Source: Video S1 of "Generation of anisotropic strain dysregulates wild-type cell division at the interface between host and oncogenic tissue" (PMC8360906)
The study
The authors make a cluster of oncogene-expressing cells (kRasV12 or cMYC) within the otherwise normal animal cap epithelium of living Xenopus laevis embryos, and study the mechanics and behaviour of the cluster and of the surrounding wild-type tissue.

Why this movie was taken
It is part of the basic description of the kRasV12 model. Embryos received Cherry-histone H2B and BFP-CAAX mRNA at the 2-cell stage, then one cell was injected with GFP-kRasV12 mRNA at the 32-cell stage. The embryo is filmed live at early gastrula stage 10. Green, GFP-kRasV12 (the cluster); red, nuclei (cherry-H2B); blue, cell edges (BFP-CAAX). Non-green cells are the wild-type host tissue. Single panel; per the methods, frames are maximum intensity projections of confocal stacks (slices 4.99 µm apart), one per minute. The printed clock runs from 0 to 39 min. No scale bar.

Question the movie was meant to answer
How do the GFP-kRasV12 cells behave within the superficial layer over time, and does their position in that layer change?

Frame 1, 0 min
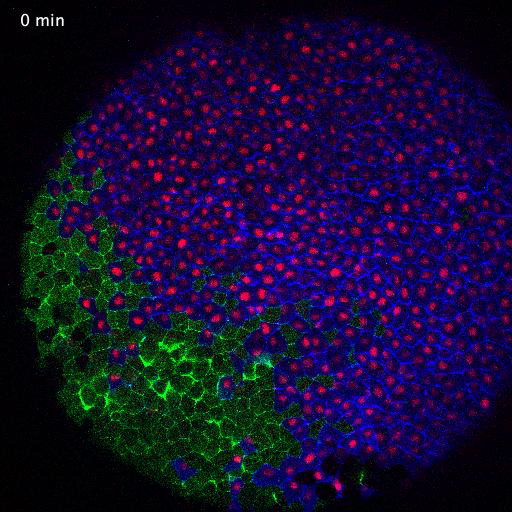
The tissue is the animal cap of an early gastrula: a superficial epithelium, sealed by apical junctions, over looser deep cells. At this stage the cap normally thins and spreads by epiboly, while its cells divide and its junctions carry actomyosin tension. The experiment asks whether cells with constitutively active kRas keep their place in this sheet, since in other epithelia Ras-transformed cells can be extruded apically, driven partly by their normal neighbours.

At the start, the kRasV12 cells form a large, mostly coherent patch with a polygonal, tightly packed outline, so they are still integrated in an epithelium. GFP-kRasV12 outlines many of them, as expected for a lipid-anchored membrane protein, and a few groups have much stronger borders, probably from higher expression or from steep or overlapping membranes summed in the projection. The boundary with the host is ragged: single kRasV12 cells lie among wild-type cells, and wild-type cells with H2B-marked nuclei sit inside the patch, probably through mixing of lineages since the 32-cell stage. Most kRasV12 cells show little H2B or CAAX signal, probably because their lineage inherited little of that mRNA, so their divisions will be hard to follow. No cell is clearly being extruded, though a projection cannot settle depth.

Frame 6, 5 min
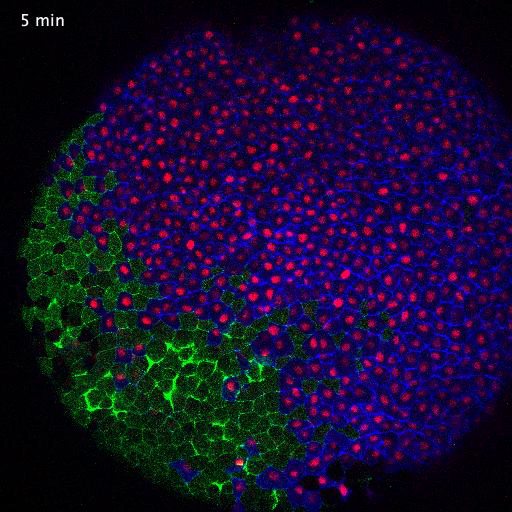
The kRasV12 cells are moving with the epithelium rather than leaving it. Most of the patch and the neighbouring host shift gradually in the same direction, and the patch's lower part lags. Neighbours stay together and the ragged boundary keeps its pattern, down to the isolated kRasV12 cells among wild-type ones. Junctions therefore probably still couple the two populations. The uneven shift fits the embryo rotating under the objective, though tissue flow could contribute.

Inside the patch, the strongly labelled borders persist around the same group of cells while their outlines change modestly, so they belong to particular cells rather than to flicker. Another strong GFP accumulation appears near the lateral edge, perhaps from membrane folding or piling, although a changing tilt could also expose it. The diffuse GFP/CAAX fan at the boundary narrows, probably as a sloping or overlapping membrane changes angle. In the host, closely paired nuclei near the boundary may be daughters of a recent division. No kRasV12 cell visibly leaves the layer.

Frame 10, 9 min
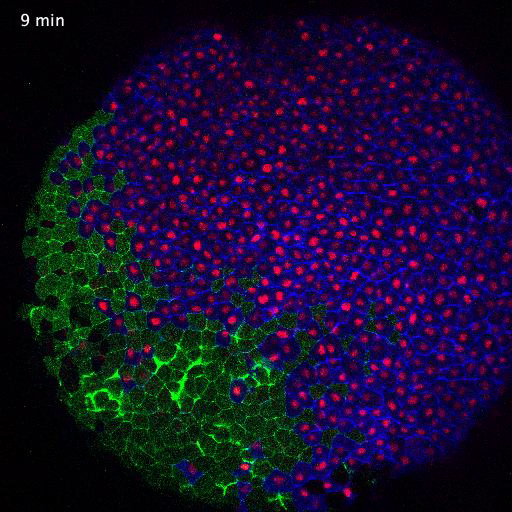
The kRasV12 cells stay in the epithelium, and the main change is where their strongest membrane signal lies. In the central network the upper arch fades while the long branch beside it persists, and star-shaped accumulations sharpen at vertices near the host boundary. Nearer the embryo's edge, strong GFP-kRasV12 extends around more of one small cell and its border brightens by about a quarter, yet the cell's open surface keeps roughly the same size. Membrane is therefore probably folding, ruffling or tilting at that border, rather than the apex closing. Apical constriction or rounding could still act elsewhere, but no myosin marker tests this.

At the boundary, a thin CAAX-labelled host wedge among kRasV12 cells loses more than half of its remaining visible surface while the adjacent GFP/CAAX fan becomes conspicuous again, so its neighbours are probably squeezing or covering it. Among host cells, two speckled GFP/CAAX streaks appear from about 7 to 8 min. The paired host nuclei keep the spacing they had at 0 min, so any division that made them ended before filming. Far from the patch, a host cell's H2B flattens into a metaphase-like plate at 6 to 8 min. Drift continues, and neighbours largely keep their places.

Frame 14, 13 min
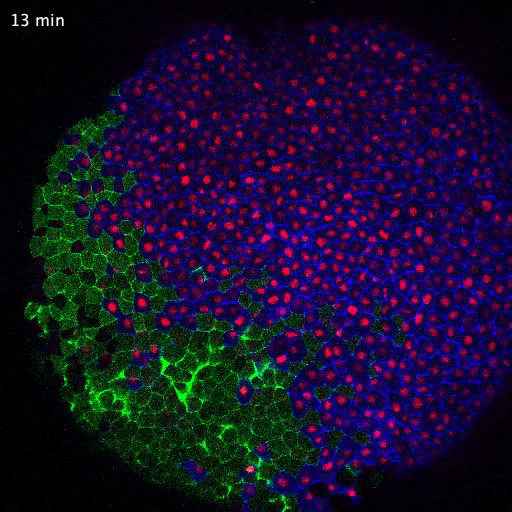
The kRasV12 cells stay joined to the sheet while strong membrane is rearranged around cells that keep their open surfaces. The small cell near the embryo's edge remains open inside its ring, whose GFP-kRasV12 starts to dim, and more strong membrane lies beside it. In the central network, the upper-left arm has gone and the remaining borders meet in a V. The fan at the boundary gathers into a branched star, and the host wedge beside it is almost hidden. Border folding, ruffling or overlap would explain signal that rises without a cell shrinking, though apical constriction remains possible at the stars.

Among host cells, the speckled GFP/CAAX streaks tighten into a line by 11 min and add a second arm. Faint GFP was already there, well below that of other isolated kRasV12 cells, so this may be a dim cell narrowing or a mostly deep cell sending membrane upward.

Two host cells reach probable metaphase, their H2B flattening into bars by 11 to 13 min: one enclosed by kRasV12 cells and one at the patch's upper boundary. At the lateral edge, a rounded GFP profile protrudes beyond the outline; it may be bulging, or just seen side-on. kRasV12 membrane newly visible at the upper rim supports whole-embryo rotation.

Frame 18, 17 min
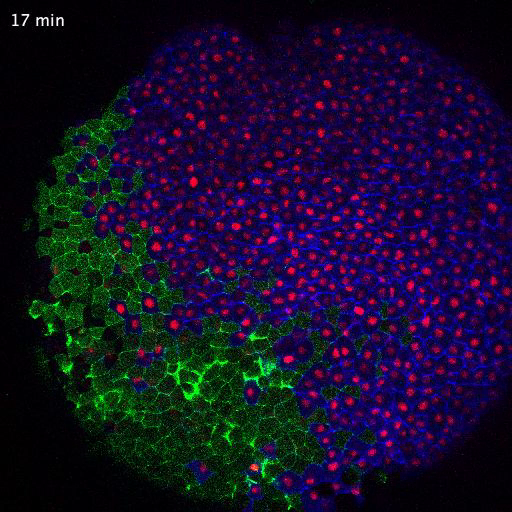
The kRasV12 cells keep redistributing membrane while remaining in the sheet, and the accumulations prove reversible rather than steps toward extrusion. In the central network, the thick wedge of GFP-kRasV12 membrane on the left thins within about two minutes and opens into small loops around individual cells, while membrane stays crowded at the base of the V. Near the embryo's edge, the ring's border dims by about a quarter around a cell that is still open, as nearby signal turns diffuse. The boundary fan, which had gathered into a star, spreads again, and the host wedge beside it is now hidden. A neighbouring kRasV12 vertex develops a sharper, drawn-out star. Relaxing cortical actomyosin, or unfolding and tilting of membrane, would fit.

The two host cells in metaphase are moving on: the plate at the upper boundary has faded, and the one enclosed by kRasV12 cells has dimmed, without resolved daughters yet. The bright oval H2B nucleus beside the fan, by contrast, was uncovered as the fan withdrew and keeps its shape, so it is probably in interphase. The protruding GFP profile remains attached at the lateral edge. More kRasV12 tissue appears at the upper rim, and the host surface there dips into a groove, so tissue bending may add to rotation.

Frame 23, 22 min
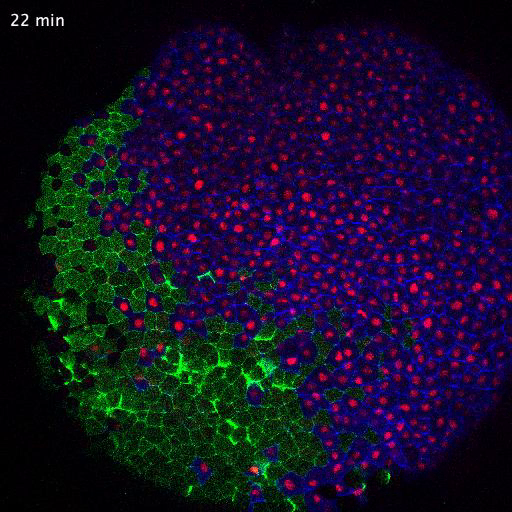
A wild-type cell enclosed by kRasV12 cells is dividing, so the host is completing mitosis inside the cluster. Its dim H2B plate resolves into two masses at opposite ends by 20 to 21 min, and the cell lengthens and narrows at its waist by 22 min. A new GFP-kRasV12 star forms beside one of its ends over the same minutes; the neighbour may be pulling on it, or simply adjusting its membrane as the cell lengthens. The host cell at the upper boundary also shows separated H2B masses by 21 to 22 min.

Among the kRasV12 cells, the crowded base of the V in the central network opens and thins within about three minutes, as a neighbouring junction gathers GFP-kRasV12 into a thick star by 22 min. Shorter bars strengthen farther into the patch. These shifts are local and reversible, as pulses of contraction or border ruffling would be. The GFP/CAAX line among wild-type cells persists and sharpens into a bracket.

At the lateral edge, the protruding profile merges into the patch outline rather than detaching, so it was more likely a tilted or bulging cell than one being extruded. The shared drift slows sharply, with neighbours preserved.

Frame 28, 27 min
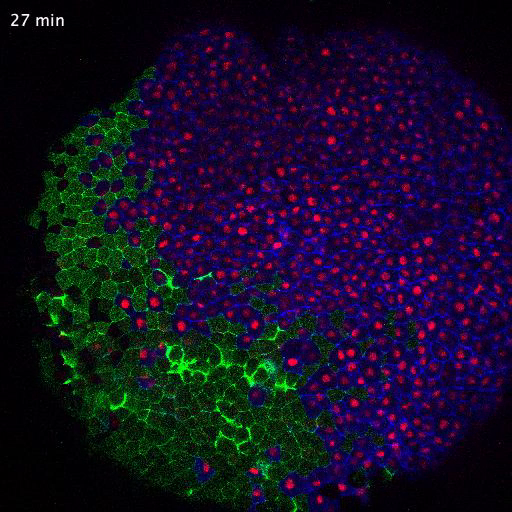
The wild-type cell inside the cluster finishes dividing, and kRasV12 membrane comes to lie between its daughters. Its waist pinches to a thin bridge by 24 min and the two H2B-marked daughters are apart by 25 min. The star at its flank sends a GFP/CAAX arm along the furrow and around one daughter, so a kRasV12 neighbour probably advances as the furrow ingresses. The arm therefore follows a host division, rather than showing that kRasV12 tension alone deforms the host.

Elsewhere the kRasV12 cells continue to rearrange membrane within the sheet. The star in the central network stays dense and extends into rings around adjoining cells, and membrane closes around one small cell at the former V. Farther into the patch, separate bars join into a chain outlining several cells whose surfaces stay open. Strong signal is thus spreading along connected junctions, perhaps through tension or border ruffling.

Among host cells, the GFP/CAAX bracket flattens toward a bar as its lower arm fades, consistent with a cell pinched to a narrow surface or with a deeper cell's protrusion. Just above the divided pair, another host cell probably enters mitosis, its large round H2B nucleus condensing into a compact, tilted bar. I see no kRasV12 cell detach.

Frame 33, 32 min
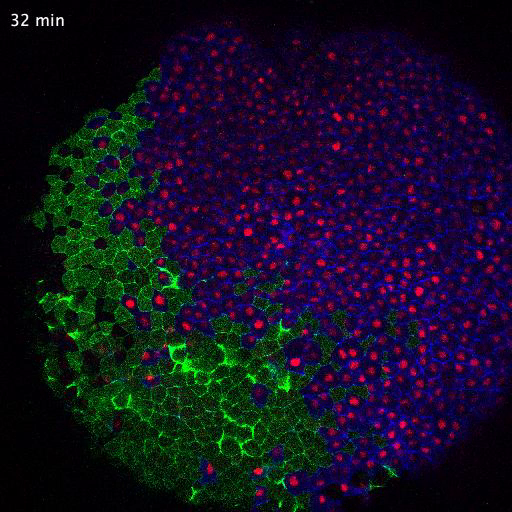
The GFP/CAAX bar among wild-type cells is withdrawing from view. It thins from about 29 min and is a short, faint line by 32 min, with host cells close together where it was; GFP elsewhere does not fade, so this is not bleaching. A cell slipping below the surface would explain it, as would a deeper kRasV12 cell retracting a protrusion. No rounded body appears above the sheet, so apical extrusion has no support here, but the projection cannot show where the membrane went.

Around the recently divided host pair, kRasV12 membrane thickens between the daughters, whose H2B brightens as nuclei reform, and the star beside them thickens at its base. The daughters are thus separated by kRasV12 neighbours, a small local loss of host contact.

Within the patch, strong sites turn over: the ring at the former V opens to fragments, and the nearby dense star thickens. Near the embryo's edge, membrane closes into a loop around one cell without its surface shrinking much. The fan at the boundary dwindles, and the nucleus of the hidden host wedge begins to show again.

The host cell just above the divided pair keeps a metaphase-like plate until 31 min, and its H2B then dims without resolved daughters. Another host cell at the patch boundary has H2B elongating for mitosis.

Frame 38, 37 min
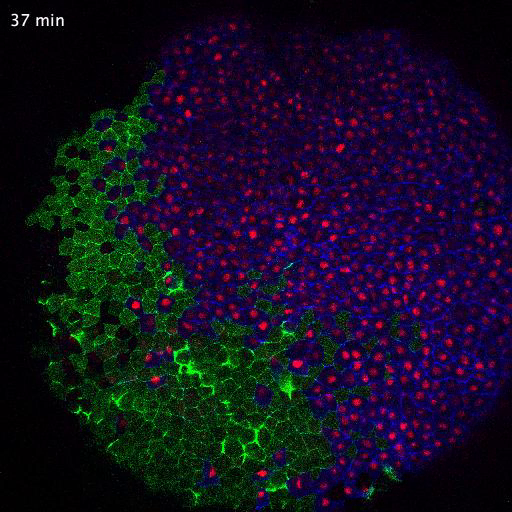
A wild-type cell that had vanished among the kRasV12 cells comes back into view. The GFP/CAAX fan withdraws at 34 to 36 min, and a CAAX-labelled wedge with a dim nucleus is exposed where the host wedge was lost from view early on. It is probably the same cell, so its disappearance was reversible covering or narrowing, not loss from the layer.

The kRasV12 cells are still in the sheet, and their strong sites keep relocating. In the central network, the arc around the larger cell breaks down over about four minutes, while the ring beside it stays tight around a small cell. Near the embryo's edge, the loop opens: one side fades while GFP-kRasV12 gathers into a branched star on the other, and the cell's surface stays open. Farther into the patch, the long chain shortens and gathers into thick junctions. This fits tension or ruffling that shifts along borders more than cells closing their apices.

Among host cells, the first GFP/CAAX line is gone by 36 min, with no cell visible above it. A second appears nearby as a spot and lengthens into a line.

A host cell at the lower boundary has probably entered mitosis, its round H2B nucleus becoming a bar while the adjacent kRasV12 bracket thickens. Laterally, more connected kRasV12 cells come into view, supporting rotation rather than extrusion.

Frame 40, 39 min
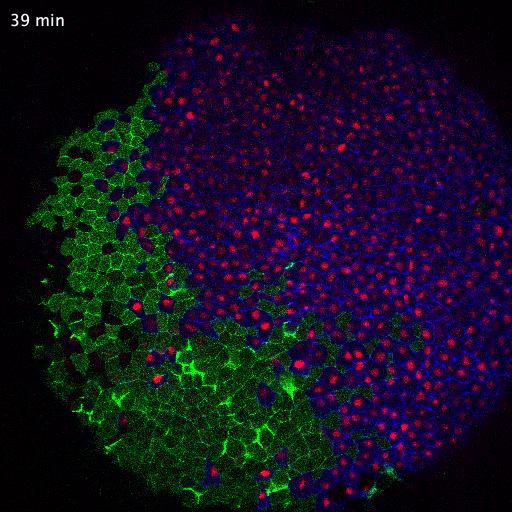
The kRasV12 cells end the movie still joined to the epithelium, and their membrane changes have stayed local. In the central network, GFP-kRasV12 membrane stays tight around the small cell while the remaining arc above it thins further and short arms extend below, so strong signal now lies along the next borders. The star near the embryo's edge thickens beside a cell that stays open. Contraction, border ruffling or tilted membrane could each do this, and myosin is not labelled.

Among host cells, the second GFP/CAAX line keeps its length and thickens, so whether it is a narrowing cell or a deeper cell's protrusion is unresolved. The re-exposed host wedge stays visible. Host divisions continue: the cell whose tilted plate had dimmed now shows two faint H2B masses at opposite ends, the cell at the lower boundary keeps its bar, and two cells farther from the cluster reach probable metaphase.

Over 39 min, neighbours largely kept their places, except where a dividing host cell's daughters were parted by kRasV12 membrane, and no cell was seen detaching apically. That argues against rapid bulk extrusion, but not against slower or basal loss, which this projection could miss; in zebrafish epidermis KRasV12 cells leave both apically and basally (PMC8664939).

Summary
The animal cap is a junction-sealed epithelium in which kRasV12 cells and wild-type host cells share borders. Over 39 min the kRasV12 patch, including its ragged edge and its isolated cells, shifts together with the adjacent host, quickly until about 17 min and slowly afterwards. Whole-embryo rotation probably explains much of this, because new kRasV12 tissue comes into view at the upper rim.

Within the patch, GFP-kRasV12 membrane repeatedly gathers into stars, rings and bars and then disperses. A ring near the embryo's edge brightens by 9 min and dims by 17 min around a cell whose open surface barely changes. Strong signal then moves between neighbours in the central network (17–22 min), persists at some sites (27–32 min) and loosens at others (37–39 min). Border folding, ruffling, tilt or shifting tension would fit; apical constriction is not shown.

Host cells divide throughout. One enclosed by kRasV12 cells is in metaphase at 13 min, has separating H2B masses by 21 min and splits by 25 min, and kRasV12 membrane then lies between its daughters. A host wedge at the boundary disappears beside a GFP/CAAX fan by about 13 min and is exposed again by 36 min.

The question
This movie answers the question partly. The kRasV12 cells behave as a coherent, active part of the superficial layer: they stay in contact with their neighbours and keep reshaping their borders. The 0, 22 and 39 min frames show the patch still integrated, and no cell is seen rounding up above the sheet and detaching. A profile protruding at the lateral edge at 13 min later merged into the patch outline. Rapid bulk apical extrusion is therefore unlikely in this window. An isolated GFP/CAAX bracket, sharp at 22 min and gone by 36 min, leaves open whether a cell slipped inward. Maximum projections hide depth, and 39 min is too short to exclude later loss.

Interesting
1. Strong GFP-kRasV12 borders come and go (9, 22, 39 min) while measured cells beside them keep their surface area. I am fairly sure of the pattern and unsure of the cause; mutant RAS is linked to membrane ruffles in other cells (PMC8191585). Image myosin II, F-actin and PI3K activity in optical cross-section, with a GFP-CAAX control patch, and compare ROCK with Rac inhibition.

2. Narrow GFP/CAAX lines among host cells appear, sharpen and vanish (8–36 min), and a second forms after 32 min. Isolated kRasV12 cells might constrict and ingress, or deep kRasV12 cells might push protrusions up; normal Xenopus deep cells direct protrusions toward the superficial layer (PMC4865533). My confidence is low. Follow single cells in cross-section for hours, against isolated control-GFP cells.

3. A kRasV12 star and arm form beside a dividing host cell and end up between its daughters (22–27 min). kRasV12 neighbours might advance into host furrows, which over many divisions would mix the populations and make the boundary ragged. I am confident of this one event but not that it is specific to kRasV12. Count daughter contacts after host divisions beside kRasV12 and control-GFP cells, and map host mitoses against distance from the boundary.

